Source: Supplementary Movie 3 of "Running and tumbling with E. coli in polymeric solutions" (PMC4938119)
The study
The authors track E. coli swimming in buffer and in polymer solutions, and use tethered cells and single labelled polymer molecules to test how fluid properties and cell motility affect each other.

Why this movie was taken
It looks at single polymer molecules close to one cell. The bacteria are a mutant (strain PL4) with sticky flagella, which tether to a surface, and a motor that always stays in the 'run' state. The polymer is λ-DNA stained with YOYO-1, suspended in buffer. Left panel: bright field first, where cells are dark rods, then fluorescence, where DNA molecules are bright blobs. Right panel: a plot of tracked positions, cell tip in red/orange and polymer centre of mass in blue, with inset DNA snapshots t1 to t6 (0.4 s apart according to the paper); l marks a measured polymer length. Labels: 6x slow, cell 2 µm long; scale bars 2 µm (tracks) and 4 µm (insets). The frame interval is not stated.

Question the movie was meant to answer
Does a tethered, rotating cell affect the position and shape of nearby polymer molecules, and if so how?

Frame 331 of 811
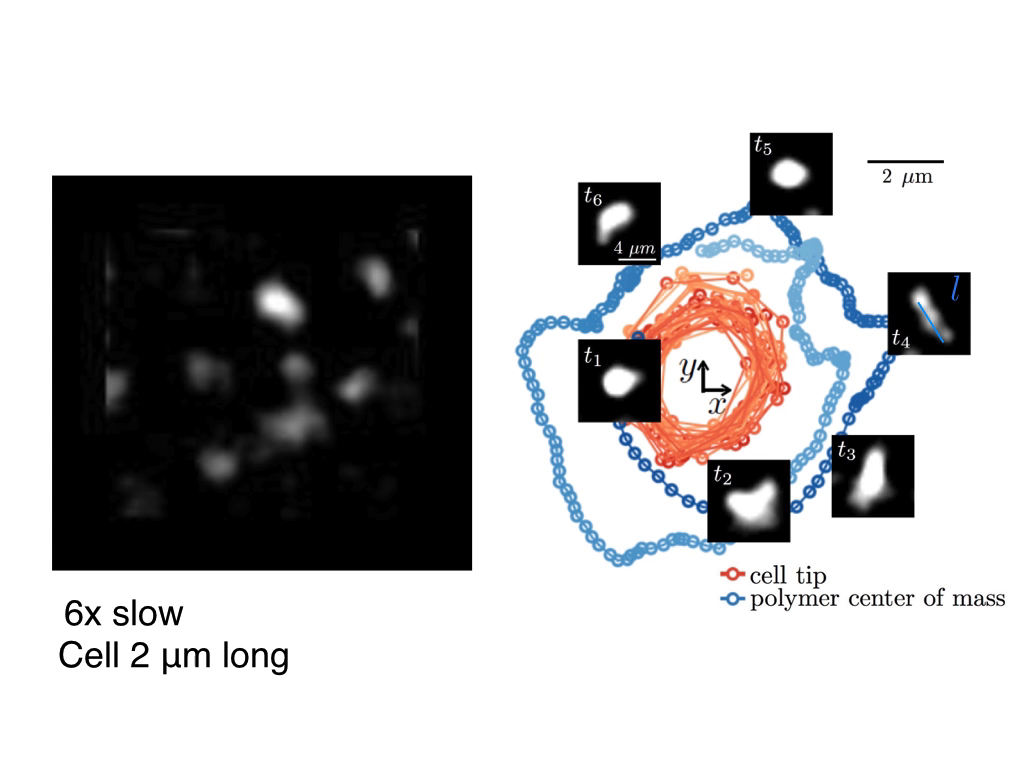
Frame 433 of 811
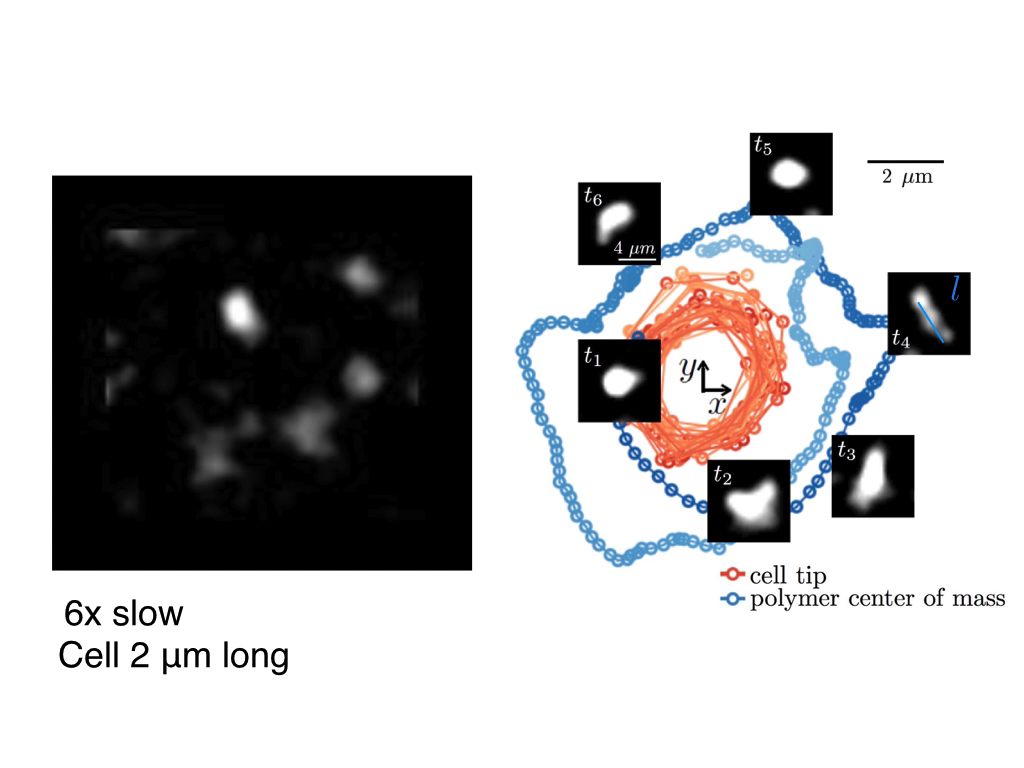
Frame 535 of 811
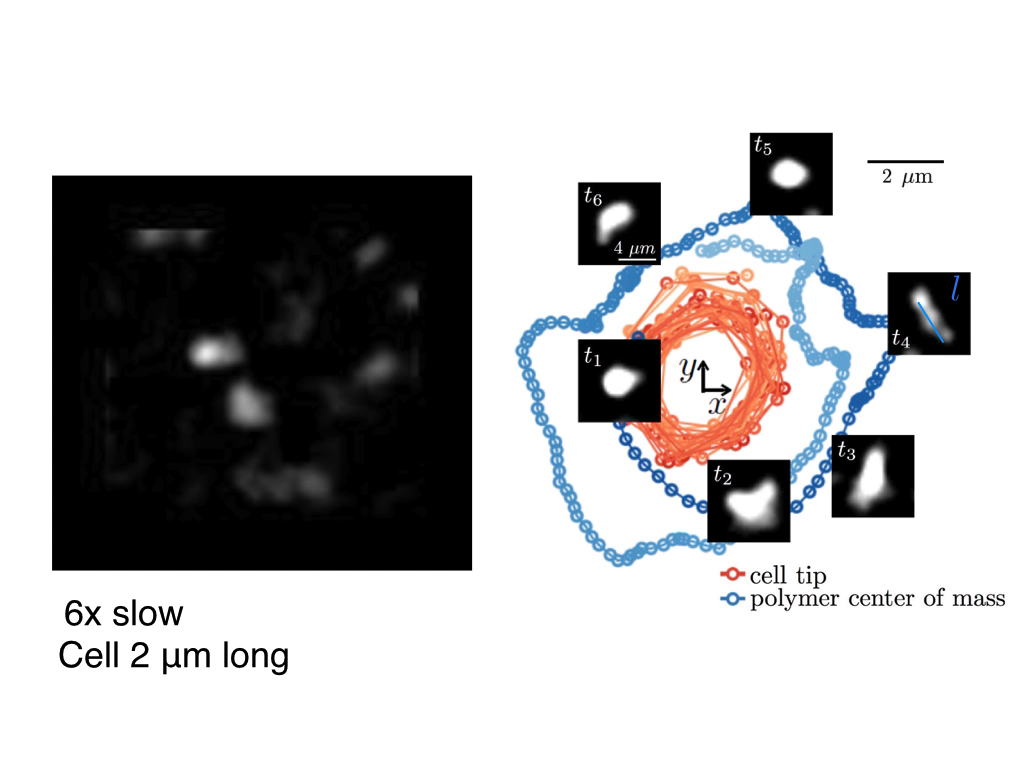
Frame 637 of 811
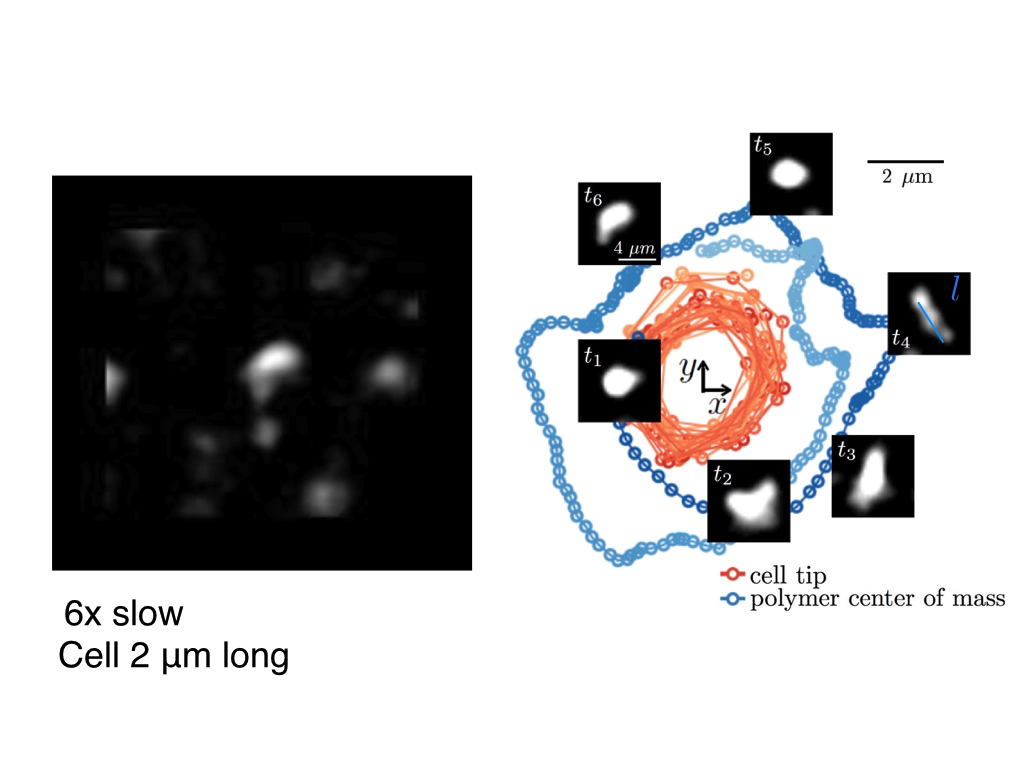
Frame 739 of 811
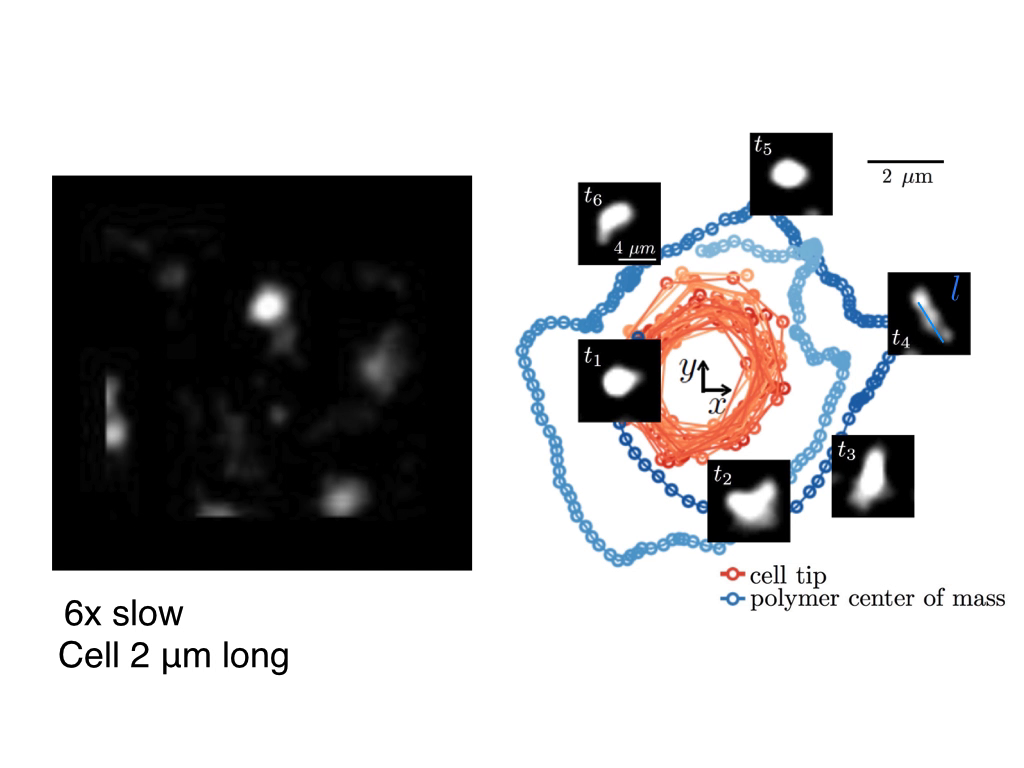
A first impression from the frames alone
DNA makes a small counterclockwise loop once per cell turn on top of its slow orbit. Seen: the notes record a small loop about every 18-20 frames in 331-433, 535-739 and 739-807, close to the 19-20 frame turning period of the central cell in bright field; distant molecules lack a comparable loop, which argues against stage shake. The contact sheets are spaced too near one period to show it independently. Known: at low Reynolds number a sweeping or tilted rod can move nearby particles on epicycles superimposed on a slow orbit. Inference: the DNA feels the separate passes of the motor-driven body, not just a steady vortex. The chain would then be forced periodically on a time scale that may be comparable to its relaxation time. The background mentions only transport and shape, so this periodic forcing would be an added result.

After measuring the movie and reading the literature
DNA loops about once per bacterial turn
In one movie, one DNA molecule slowly circling a bacterium that spins on the spot also makes a small loop in the same direction about once per turn of the bacterium, as stirred fluid would be expected to make it do.

What cannot be tested comes first. Cell and DNA were not filmed together, there is no stopped-motor control, and one molecule around one cell is all there is. Phase locking and cause are therefore untested.

A bacterium glued down by its flagellum is spun by its own motor and sweeps its body round like a clock hand. The paper shows DNA nearby being carried slowly round and stretched. The first reader noticed a small extra loop about once per turn, and it is there. Each image is held for three file frames, so the loop is sampled about 6.6 times. Over 164 images the near molecule's track has one dominant counterclockwise line at 6.58 images, about 3.2 px, or 2.7 px after filter correction. None of 2000 shuffled tracks reached it. It survives removal of tracker glitches, and 22 of 23 short windows turn the same way.

The cell turns counterclockwise too. Its period is 6.2 images by sinusoid fit and 6.67 by unwrapped angle. These bracket the DNA's, but the fitted frequency differs from the DNA's by 6%, beyond formal error. 'About once per turn' holds; exact locking is not shown.

Shake is unlikely: 5 of 6 distant molecules show no significant loop, and the sixth is borderline at 2 px. Overlap with a glowing cell is unlikely because both edges of the blob move together, though a weak rotating signal remains near the pivot and many images are saturated. Contact with the cell tip or a loose tether could contribute.

Ordinary viscous flow is enough in principle. A simple wall-bounded rotating rod gives a loop of the same sense and a similar ratio of loop to drift, with assumed rod length and heights.

The claim that the polymer is forced near its relaxation time is not supported. The paper's value is about 3 s, probably much longer than a turn. No shape or brightness change reached significance, but the shape test missed an injected 3 px change, so it decides nothing.

The paper calls the flow time dependent but reports no loop in text, Figure 6, or SI-Figure 8. Figure 6A's smooth track resembles a 5-7 image average of the raw one, which would hide the loop; this is inference.

The effect is known in kind: a tracer around a single artificial cilium circles once per turn on top of drift (PMC3304323). Only the bacterial, single-DNA setting is new.

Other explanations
1. Stage or camera shake: would move every molecule alike. Far molecules tracked in the same frames (BOT, RB) show 0.7-0.8 px, not significant. About 1%.
2. Frame-repeat artefact or aliasing: repeats are 3 frames, against 20. Aliasing of a faster turn cannot be excluded from pixels alone; the strain's counterclockwise bias and the smooth angle sequence argue against it. About 3%.
3. Faint cell fluorescence overlapping the DNA and shifting its centroid: both far and near half-maximum edges move (4.7 and 4.2 px) and correlate at 0.73. Against dismissal: with the DNA masked, a weak counterclockwise signal remains in one annulus (0.62 grey levels, median 0.20, peak 0.147 per image), so the cell or its attached dye may be faintly visible, and 66% of images have saturated pixels. About 5%.
4. Direct knocks by the tip, or a loose tether from the DNA to the cell: a tail towards the pivot is visible around 639-700. Could contribute; as main cause about 10%.
5. Brownian wander: 0 of 2000 surrogates reached the peak. Under 1%.

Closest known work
PMC3304323 (opened passages): one artificial cilium driven round a tilted cone on a surface. Its text and Figure 2 caption describe a tracer making a circular motion with the cilium's own period, plus translation and a rotational bend around the cilium; the circle is averaged out. Same: rotating rod at a wall, passive tracer, one circle per turn on a drift. Different: magnetic cilium about 44 um long, rigid tracer. What is left as new is only the setting: a bacterial motor and a single DNA molecule.
PMC6097603 (opened passages): rotors above a wall with the Blake tensor; no tracer loops in those passages.
PMC5510807 (opened passages): bead motion by airway cilia; selects straight bead paths and uses mean speed; no per-beat loops in those passages.
PMC4938119 (source, opened): slow orbit and stretching only.
Ten searches found no report of DNA loops around a tethered bacterium; they cover only open titles and abstracts.

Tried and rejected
Brightness pulse at 0.147 per image, cited in the first draft as a possible sign of lifting: not significant on permutation (p=0.13; mean brightness p=0.45) and 66% of images have saturated pixels, so withdrawn.
Length and aspect at the loop frequency: nothing (p=0.78 and 0.84), but injected 1, 2 and 3 px changes were missed too, so this does not count as a negative; the same test finds the radial motion (p=0.001).
Clockwise loops in far molecules (UL 2.0 px, p=0.03; UR 1.3 px, p=0.08): do not survive multiple comparison and are not the sense the model gives.
Fall-off with distance: expected far signal is at or below about 1 px noise.
Rotating cell image in fluorescence as a phase clock: too weak. Upper-right rotating cell: not measurable at the crop edge. First peak detector: cluttered by flat regions, replaced.
Agreement of cell and DNA periods 'within error', as first drafted: withdrawn after a check.

